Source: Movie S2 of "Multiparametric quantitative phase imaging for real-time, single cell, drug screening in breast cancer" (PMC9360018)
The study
The authors use quantitative phase imaging (QPI), a label-free method that converts the phase shift of light through a cell into its mass, to follow three human breast cancer lines (MCF-7, BT-474, MDA-MB-231) in 96-well plates with cancer drugs or solvent.

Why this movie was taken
It is a solvent-control example, showing one whole field of view of BT-474 cells (HER2+), which the authors measure as clusters, given DMSO only. There is one panel and no dye; colour is mass per area, from 0 (dark blue) through white to 2 pg/µm² (dark red). Imaging was with a 10× objective inside an incubator, one image every 20 min, starting about 3 h after DMSO was added. The printed clock runs from 00 h to 72 h. Scale bar 200 µm. The identification rests on the file caption; no cell line or treatment is printed, and many objects in the first frame look like separate cells, so the line is not certain.

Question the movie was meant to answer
How do the number, shape, position and mass of the cells in one field behave over three days without drug?

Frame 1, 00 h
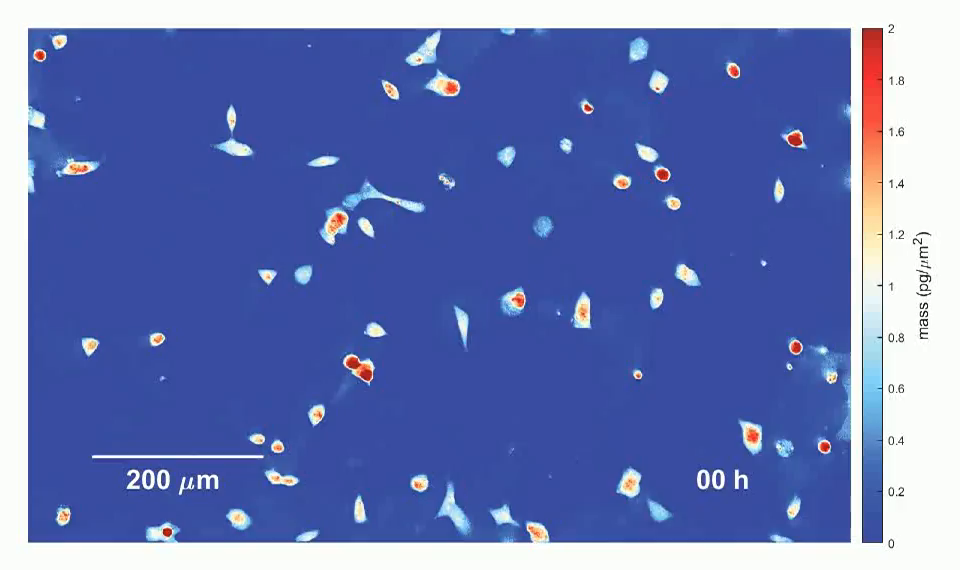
These are breast cancer cells growing on plastic with only solvent, so the movie should show what the population does when no drug restrains it. Each cell grips the surface through integrin adhesions, spreads or crawls using actin, and builds up protein and other dry mass before dividing. In BT-474, amplified HER2 is known to drive growth largely through PI3K–AKT signalling, and E-cadherin usually holds the cells in compact islands. The map reports dry mass per area, so a cell reads high when it pulls itself up into a thick ball and low when it flattens, even if its total mass is unchanged.

At 00 h the culture is sparse, with several dozen mostly single cells or pairs and plenty of free surface. Many cells are attached and polarised, drawn into spindles, triangles or long-tailed forms at roughly 0.5–1.2 pg/µm². Others are compact and reach 2 pg/µm²; one still frame cannot tell whether they are mitotic, loosely attached or dying. The dense touching pair could be new daughters or simply neighbours. A few faint discs and a speckled remnant are probably very flat or dead cells. So many separate, elongated shapes look unlike compact islands, but the authors' own untreated BT-474 cluster (Supplementary Movie S5) also begins as one spindle, so they do not argue against the line.

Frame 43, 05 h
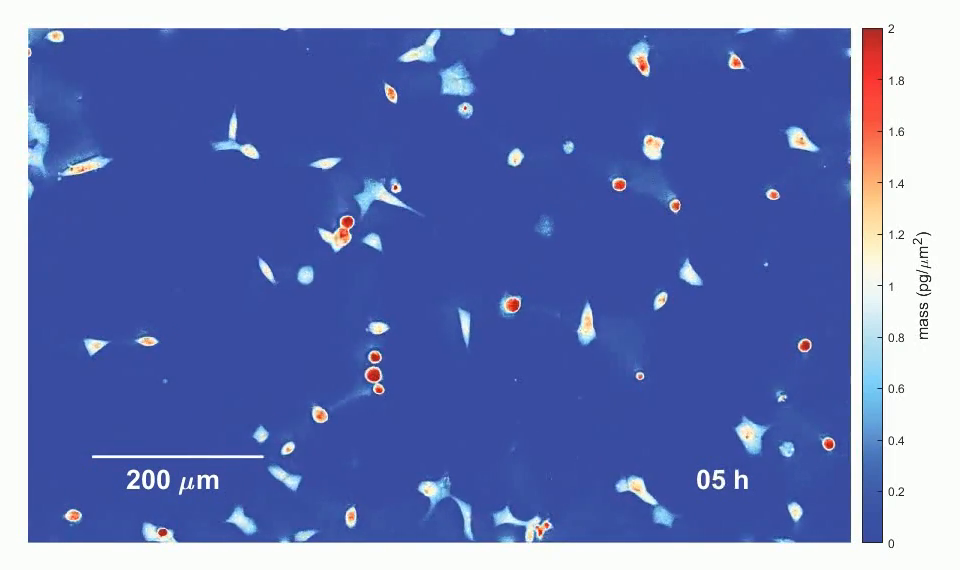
The cells are mostly negotiating their grip on the plastic, but one sequence already looks like a division. Near the upper right, a flat angular cell pulls into a ball by 02 h, stays round for about an hour, breaks into irregular dense bodies by 03 h and spreads against its neighbour. That order and pace fit mitotic rounding by cortical actomyosin followed by cytokinesis, although daughters are not resolved and the number of separate objects does not rise.

Other changes are about adhesion. Near the top, a dense cell flattens within about the first hour into a broad sheet near 0.7 pg/µm² and stays that way, and a dense angular cell near the right edge spreads after a brief spell of irregular blebbing. Actin-driven protrusion and new integrin adhesions probably drive this, so part of the early high density was incomplete spreading, not extra mass. The central cell with a thin skirt goes the opposite way and becomes a dense ball by 05 h, which fits mitotic entry or loss of adhesion. At the bottom edge, a dense round cell becomes irregular and lobed, either blebbing toward death or dividing untidily. The dense touching pair lower left of centre resolves into three balls.

The speckled remnant drifts away, so it was probably loose debris. The faint central disc stays put and fades, as a dying cell or an extremely flat one would.

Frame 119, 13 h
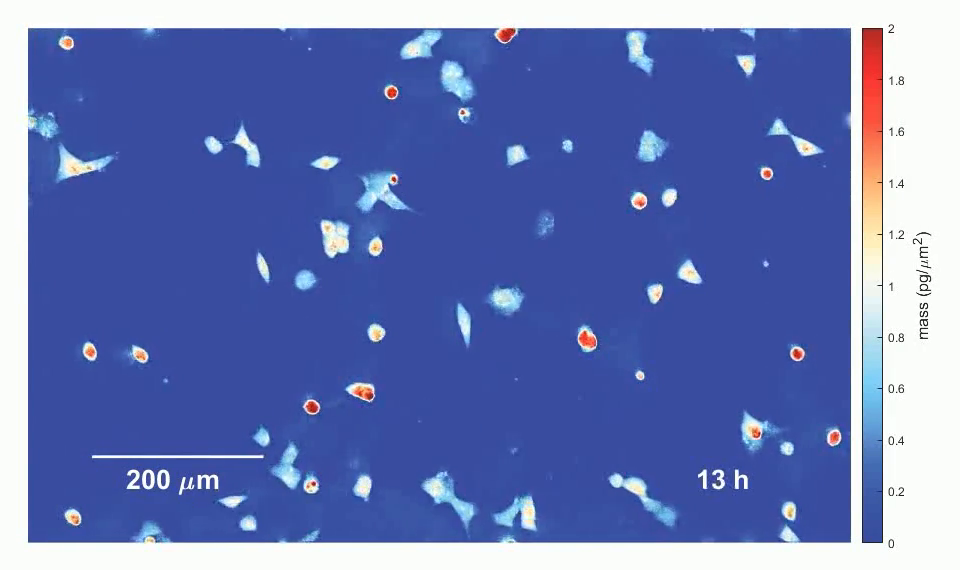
At least three cells now pass through what looks like mitosis within about two hours. Right of centre, the central cell's spindle-shaped neighbour becomes a ball by 06 h, is two touching dense bodies by 07 h, and closes within 20 min into one elongated dense body that persists through 13 h. Less than an hour of rounding followed by splitting fits mitosis and cytokinesis, so this lasting dense body is probably two daughters gripping each other rather than one arrested cell; failed cytokinesis is not excluded. Lower left of centre, the largest of the three balls splits just after 05 h, and a pair of dense lobes settles side by side as an oblong body by 06 h. A dense ball resting on spread neighbours also gives two lobes at 06 h and then blends into a lobed cluster, perhaps through E-cadherin contacts.

The central dense ball behaves differently. It reopens into one broad sheet of about 0.7 pg/µm² by 06 h and stays flat with no daughter pair, so its rounding was more likely a temporary contraction or adhesion failure. The lobed cell at the bottom edge also survives: it becomes a compact ball, then stretches beside its neighbour, so its blebbing was not terminal.

Near the upper right, two cells joined by a narrow bridge could be recent daughters, but I cannot establish their lineage. Summed mass in the field stays near 24 ng, so these divisions share out existing mass rather than follow visible growth of the population.

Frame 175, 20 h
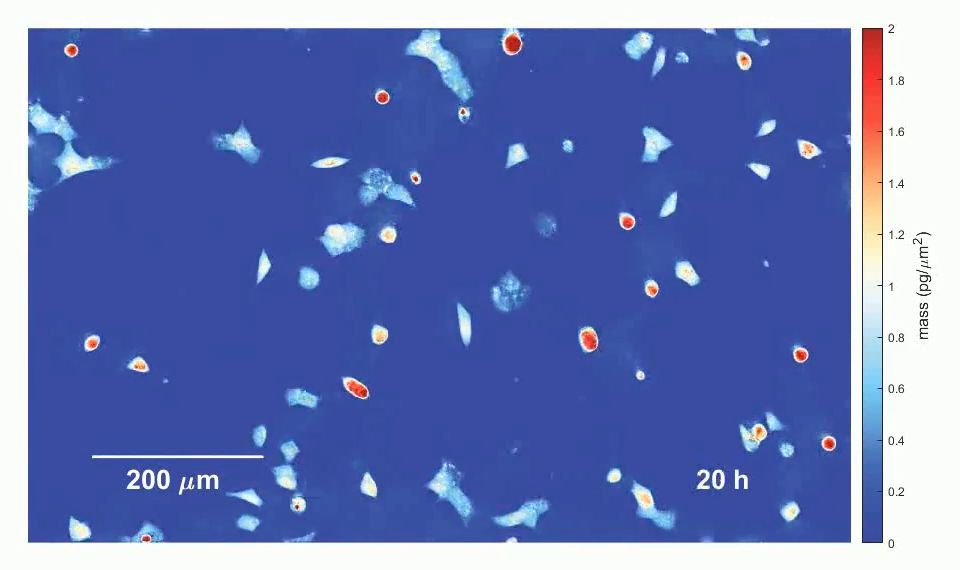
At least one more cell appears to divide. Lower left of centre, a compact ball that has been round since about 12 h becomes two small, irregular dense bodies by 14 h, which fits furrow ingression by an actomyosin ring, with blebbing at the edges. By 15 h they are pressed back together, and from 16 to 20 h they spread into a two-lobed sheet near 0.6 pg/µm². The daughters are probably readhering side by side, although a failed furrow giving one binucleate cell would look similar. The sheet's low density is mainly mass thinning over more surface, not necessarily mass being lost.

Elsewhere the bridged pair near the upper right separates, consistent with late abscission or with two migrating cells letting go. Contacts also form: two cells at the top join into a continuous strip, and the lobed cluster flattens as one unit, which favours cell–cell adhesion.

The paired body right of centre, formed by the split near 07 h, stays dense and compact through 20 h, and so does the oblong body lower left of centre. Two daughters that hold each other more strongly than the plastic would look like this, so lasting density and brief mitotic rounding are separate states.

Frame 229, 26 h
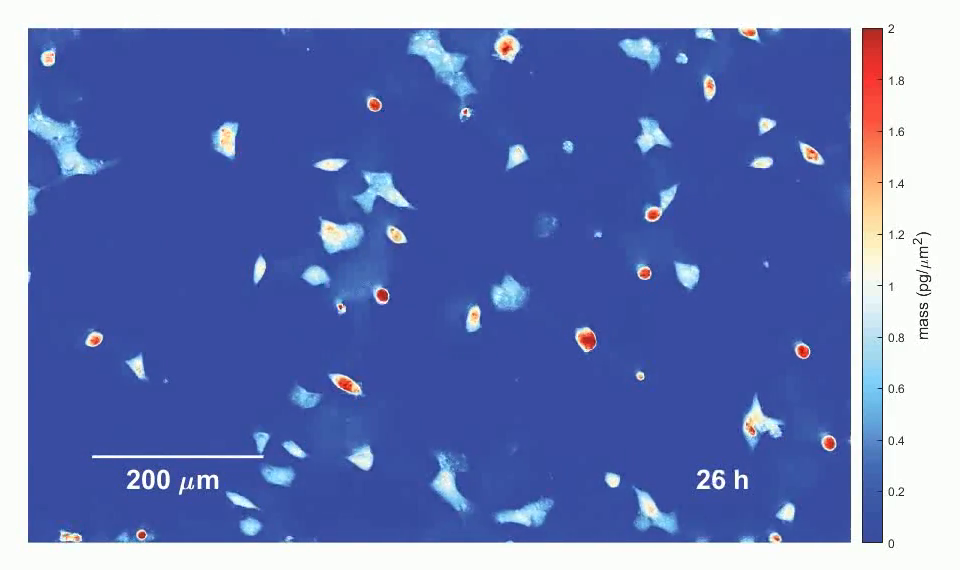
At least four cells probably divide here, and each pair presses back together before it spreads. Near the upper right, a cell is a ball for about an hour, gives two clearly separate small bodies by 22 h, and is a single oval within 20 min that later thins into a spindle. The thin spindle-shaped cell near the centre lets go of the plastic, is a ball near 2 pg/µm² at about 22 h and two touching bodies by 23 h, as an actomyosin ring would make it, then one oval body that spreads and thins by 25–26 h. At the upper left, one part of a spread group rounds at 24–25 h and leaves two dense spots, and at the lower-left edge a ball becomes two bodies at 25 h that flatten into a strip. Daughters pressed side by side explain this best, although a regressed furrow cannot be excluded in any one case.

Other dense cells are mobile. One left of centre moves roughly 45 µm upward while mostly rounded, and another reaches a spread neighbour on the right, so density alone does not mean death. The paired body right of centre stays compact. A small dense body wanders erratically between cells, probably loose debris or a dead fragment.

Separate objects do not increase, but the field's summed mass is slowly climbing, from about 24 ng early on to about 27 ng, so growth is hidden inside paired and joined cells.

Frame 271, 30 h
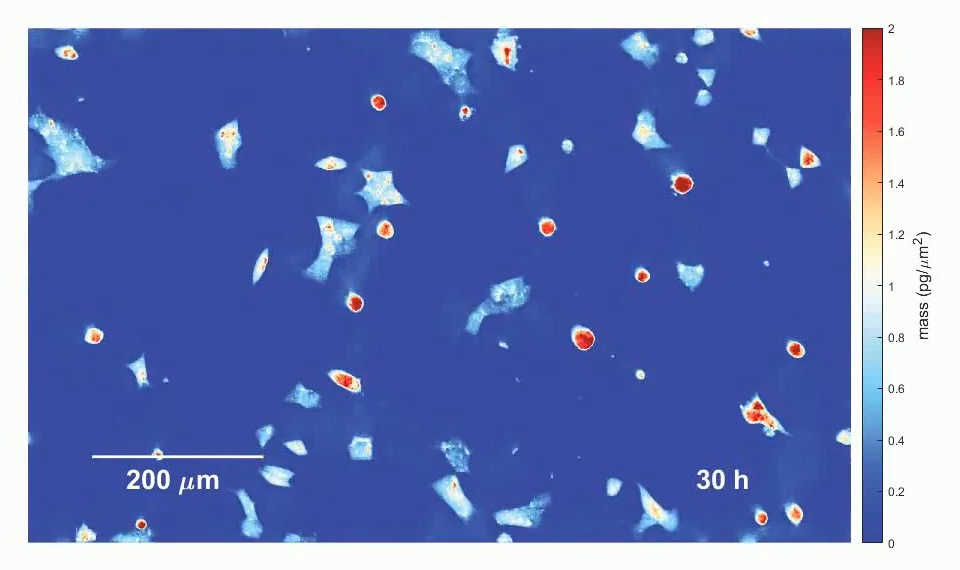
The cells continue to alternate between flattening and rounding, and the faint central disc turns out to be alive. It stays in place until about 29 h, then tightens into a ball near 2 pg/µm² by 30 h, so it was an intact, very flat cell that is probably entering mitosis. Its summed mass reads about 200 pg while flat and about 450 pg as a ball less than an hour later. Biosynthesis cannot double a cell that fast, so very flat cells must be under-measured here, and a drop in density on flattening need not mean lost mass.

At the upper right, a dense cell and its spread neighbour merge into one elongated body, then contract into a large ball between about 28 and 30 h.

Near the upper right, the spindle left by the split at 22 h flattens and becomes two small bodies, which favours completed division: daughters that looked fused for about six hours were separate cells.

Contacts also remodel. The central spread cell joins its flattening neighbour, itself the product of the split at 23 h, by 29 h, while the bottom pair thins at its junction and parts. In the lower right, a spread group pulls up into several dense lobes from about 28 h, through division or shared contraction. The paired body right of centre remains compact.

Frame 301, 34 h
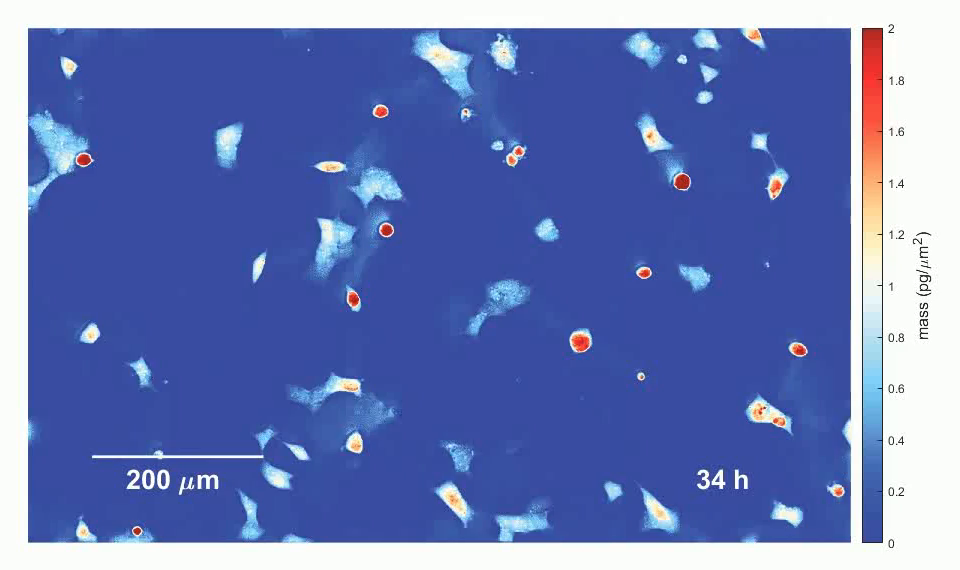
The clearest division so far happens here. In the upper centre, a spread, teardrop-shaped cell keeps its grip until about 32 h, is a dense ball by 33 h, and by 34 h is two small, dense touching bodies. That sequence and pace fit mitotic rounding by cortical actomyosin followed by cytokinesis, with the daughters not yet respread.

The former faint central cell probably divides as well. Its ball becomes two touching bodies at about 31 h, then one compact patch that is already thinning again, so it survived and its daughters are likely pressed together. At the left edge, one cell in the cohesive sheet becomes a ball by 33 h, leaving its neighbours spread; mitotic entry is likely, but it has not split.

Other cells rebuild adhesion. Two dense cells near the lower right corner meet and flatten together. Below centre-left, the oblong body that formed at 06 h thins and joins its neighbour after more than a day as a compact pair, so that state is reversible. A very faint haze of about 0.2 pg/µm² beneath it is not safe evidence of a lamella, because similar hazes come and go between dense cells within one imaging step. The paired body right of centre stays compact, so long-lasting and brief rounding represent different states.

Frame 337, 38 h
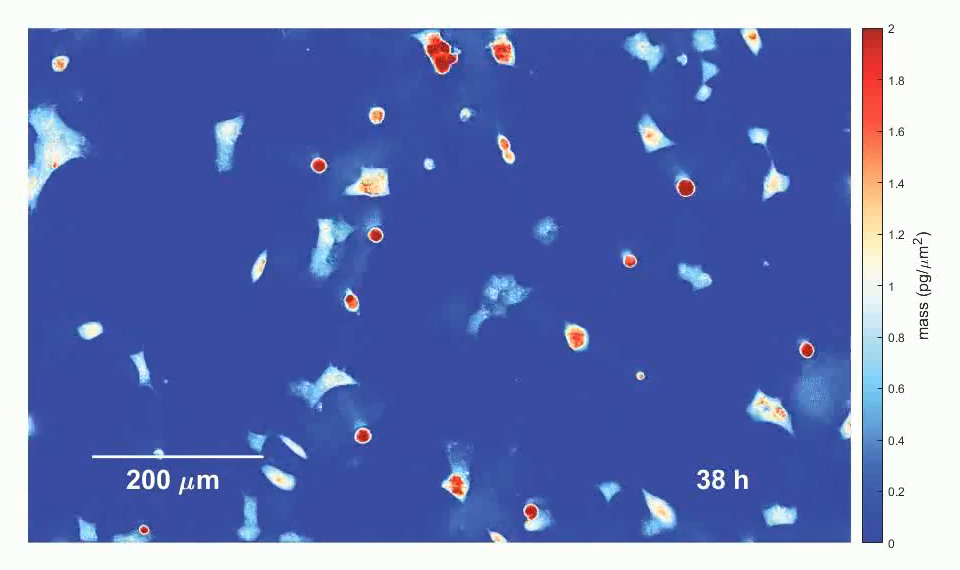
The cells enter a burst of rounding, with at least two more probable divisions among them. At the left edge, the ball in the cohesive sheet changes within one imaging step, just after 34 h, into a short bar of two dense spots lying flat against its neighbours, and both blend into the sheet. In other cells, mitotic cells weaken their grip on matrix but strengthen their hold on neighbours (PMC10104879), which would let a cell divide this way without leaving its island. Near the bottom centre, an elongated cell holds its shape until 35 h, is a dense ball at about 36 h and contains two dense lobes by 37–38 h, again fitting mitotic rounding and cytokinesis while it touches its thin neighbour.

At the top, the cells joined since 20 h pull together in about an hour and become a dense mass with several round lobes. Near-simultaneous mitosis or strong shared contraction with blebbing are both possible. Three other cells become balls by 37–38 h without splitting.

The pair from 34 h elongates and thins slightly but stays joined with a clear waist, supporting completed division. The faint haze below centre-left comes and goes too quickly to be read as a moving lamella. The paired body right of centre becomes angular with a thinner rim, so its cells are probably beginning to regain adhesion to the plastic.

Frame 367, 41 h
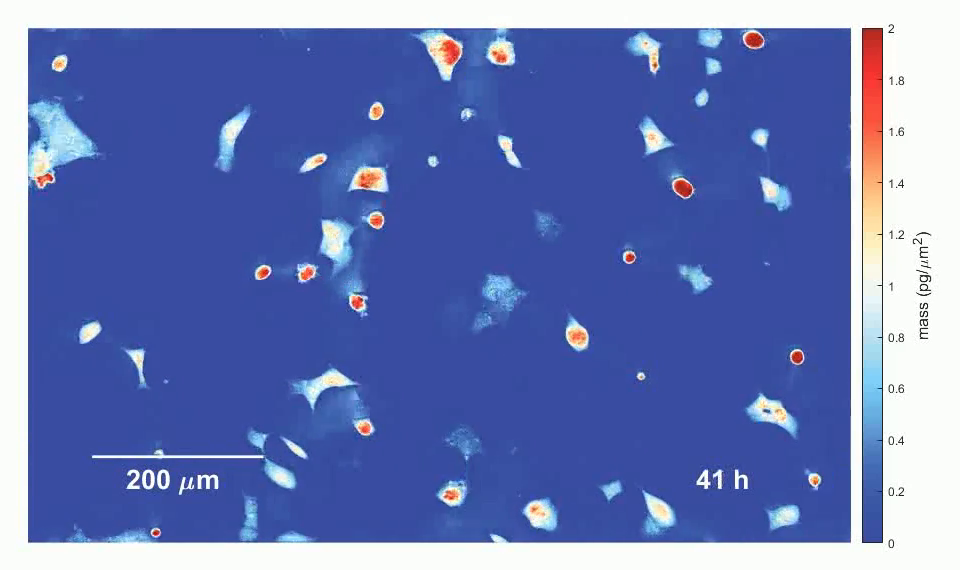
The burst of rounding now resolves into divisions. Below centre-left, a ball becomes two separate bodies about 20 µm apart at 38 h, which touch and close into one within an hour. In the upper centre-left, a ball breaks into irregular pieces, forms two touching bodies by 39 h, then stretches into one spindle. A ball at the top and another near the bottom edge also give two bodies at 38–39 h, and a cell leaving the cohesive sheet rounds, becomes two dense lobes at 40 h and is blebbed by 41 h. Five splits in about three hours, each after roughly an hour or more as a ball, fit mitosis and cytokinesis far better than blebbing alone. The closing up that follows is most simply daughters readhering against each other, as the upper-right pair of 22 h did before it parted, although failed cytokinesis cannot be excluded for any single cell.

The multilobed mass at the top smooths into one large body and respreads as a triangle; shared contraction or several hidden divisions would both end this way. The bottom-centre cell rests as one patch, so its daughters are not resolved, while its contact with the thin neighbour stretches to a strand.

The 34 h pair thins into two joined spindles, as readhering daughters would. The large ball near the upper right stays unsplit throughout.

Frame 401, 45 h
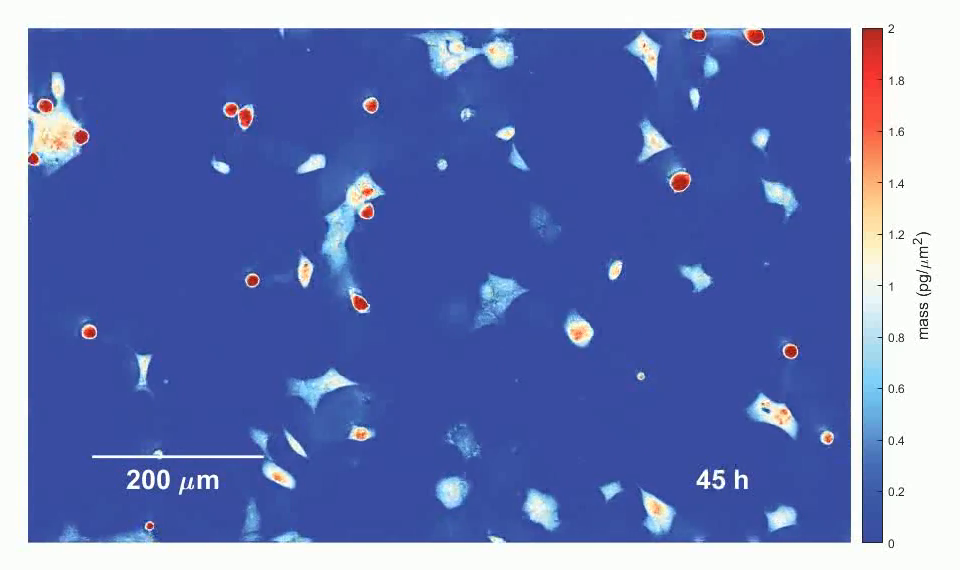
The cells let go of the plastic in a second wave of rounding, while products of earlier divisions come apart. At the left edge, a ball appears at the margin of the cohesive sheet while the rest stays flat; then, within one 20 min step at about 44 h, the whole sheet contracts to about 1.2–1.6 pg/µm² with more balls at its margins. Shared actomyosin tension would pull the sheet in, and the balls could be cells entering mitosis together. Below it, an isolated cell rounds at about 44 h, also probably entering mitosis. In the central strip, a ball becomes two dense bodies at 44 h and blends into its neighbours, a probable division inside a group, and near the lower right a cell rounds at 41 h and breaks into small dense pieces at 42 h before closing up.

To the sheet's right, a spindle-shaped cell thickens, and by 43 h a two-lobed dense body sits against two flat parts. By 45 h there are two balls and a small flat piece, so overlapping cells, a newly arrived cell or an abnormal division are all possible.

Two divisions now look complete. The 34 h daughters first part at about 42 h, and the faint central cell that split near 31 h has become two adjoining flat bodies in the same place. The blebbed cell of 41 h smooths into one spindle and the bottom-centre cell flattens as one patch; neither shows its daughters yet.

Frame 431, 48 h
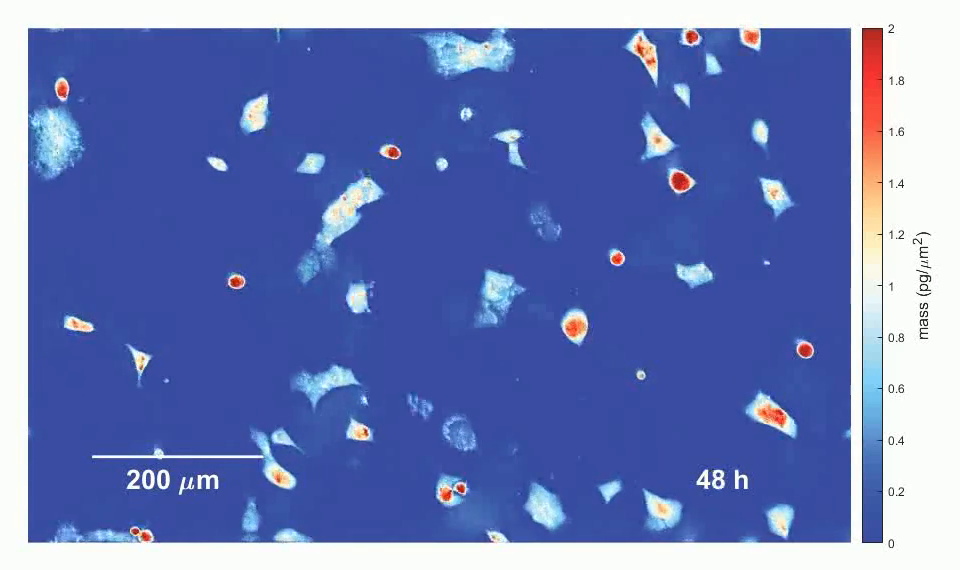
The second wave of rounding ends mainly in divisions. At the left edge, the contracted sheet's marginal balls are replaced at about 45 h by pairs of smaller dense bodies, which blend in as the sheet relaxes and flattens by 46 h. Several cells that rounded together and split together fit near-synchronous mitosis, with the contraction of the whole sheet adding to it. The isolated ball below it breaks into irregular pieces at 45 h and becomes a touching pair that elongates side by side.

Two other isolated balls, in the upper centre and left of centre, break up and form two touching bodies at about 47 h before closing up again. The two balls upper left become irregular, merge by 46 h and spread as one patch. Daughters pressed together are likely, but failed cytokinesis or blebbing remains possible in these single cells. Near the bottom centre, part of a flat patch rounds at about 47 h and has two unequal dense lobes by 48 h, a likely division.

In the central strip, the upper ball flattens into its neighbours by 46 h and the dense cell at the lower end respreads by 48 h. The adjoining spindle, blebbed after its split at 40 h, thins and makes contact as two faint bodies, so it too probably divided. The paired body right of centre still has not changed. A faint speckled body drifts quickly between cells, probably debris.

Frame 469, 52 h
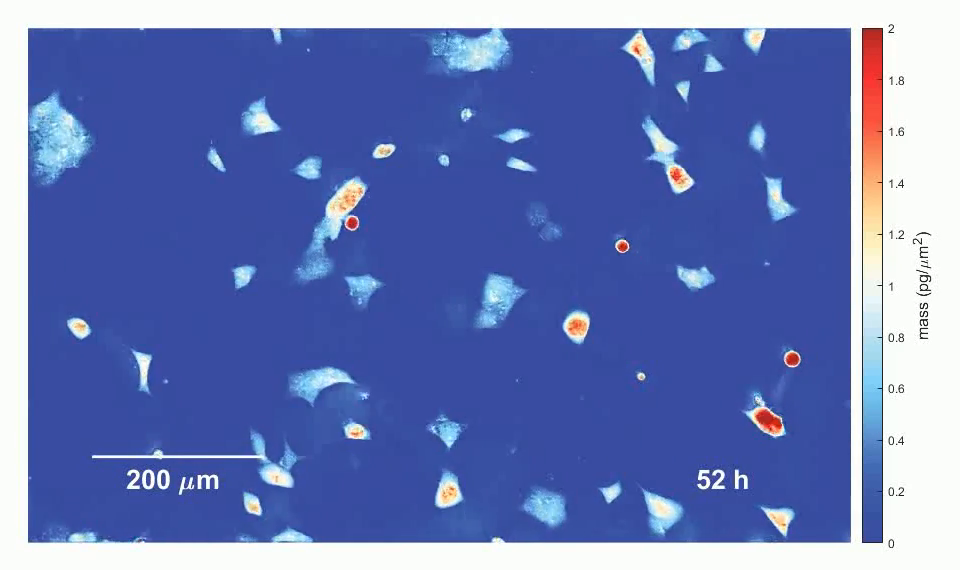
The cells mostly regain their grip, and the central strip produces a run of probable divisions. A ball appears in it at 48 h, is two dense bodies 20 min later and blends in by 49 h. A second ball forms at its upper end near 51 h and gives two dense spots by 52 h. A third, from the neighbour just below, is then a ball beside the strip at 52 h, as the upper part contracts to about 1.4 pg/µm². Cells that divide in turn while held to their neighbours explain this better than passing tension, because the balls arise in different places and two of them split.

Near the bottom centre, the two unequal lobes of 48 h close into one body within about an hour, but two dense centres remain briefly visible inside it, so two adherent daughters are at least as likely as a regressed furrow. The isolated ball left of centre becomes two-lobed at 50 h and is one thin patch by 51 h. In the upper centre, the 34 h daughters draw apart into two distinct spindles.

Near the lower right, a dense cell thickens and blebs from 50 h, so stress, early death or mitosis are all possible. The paired body right of centre stays compact. Separate objects still do not increase, and the field's summed mass levels off near 32 ng after its earlier rise.

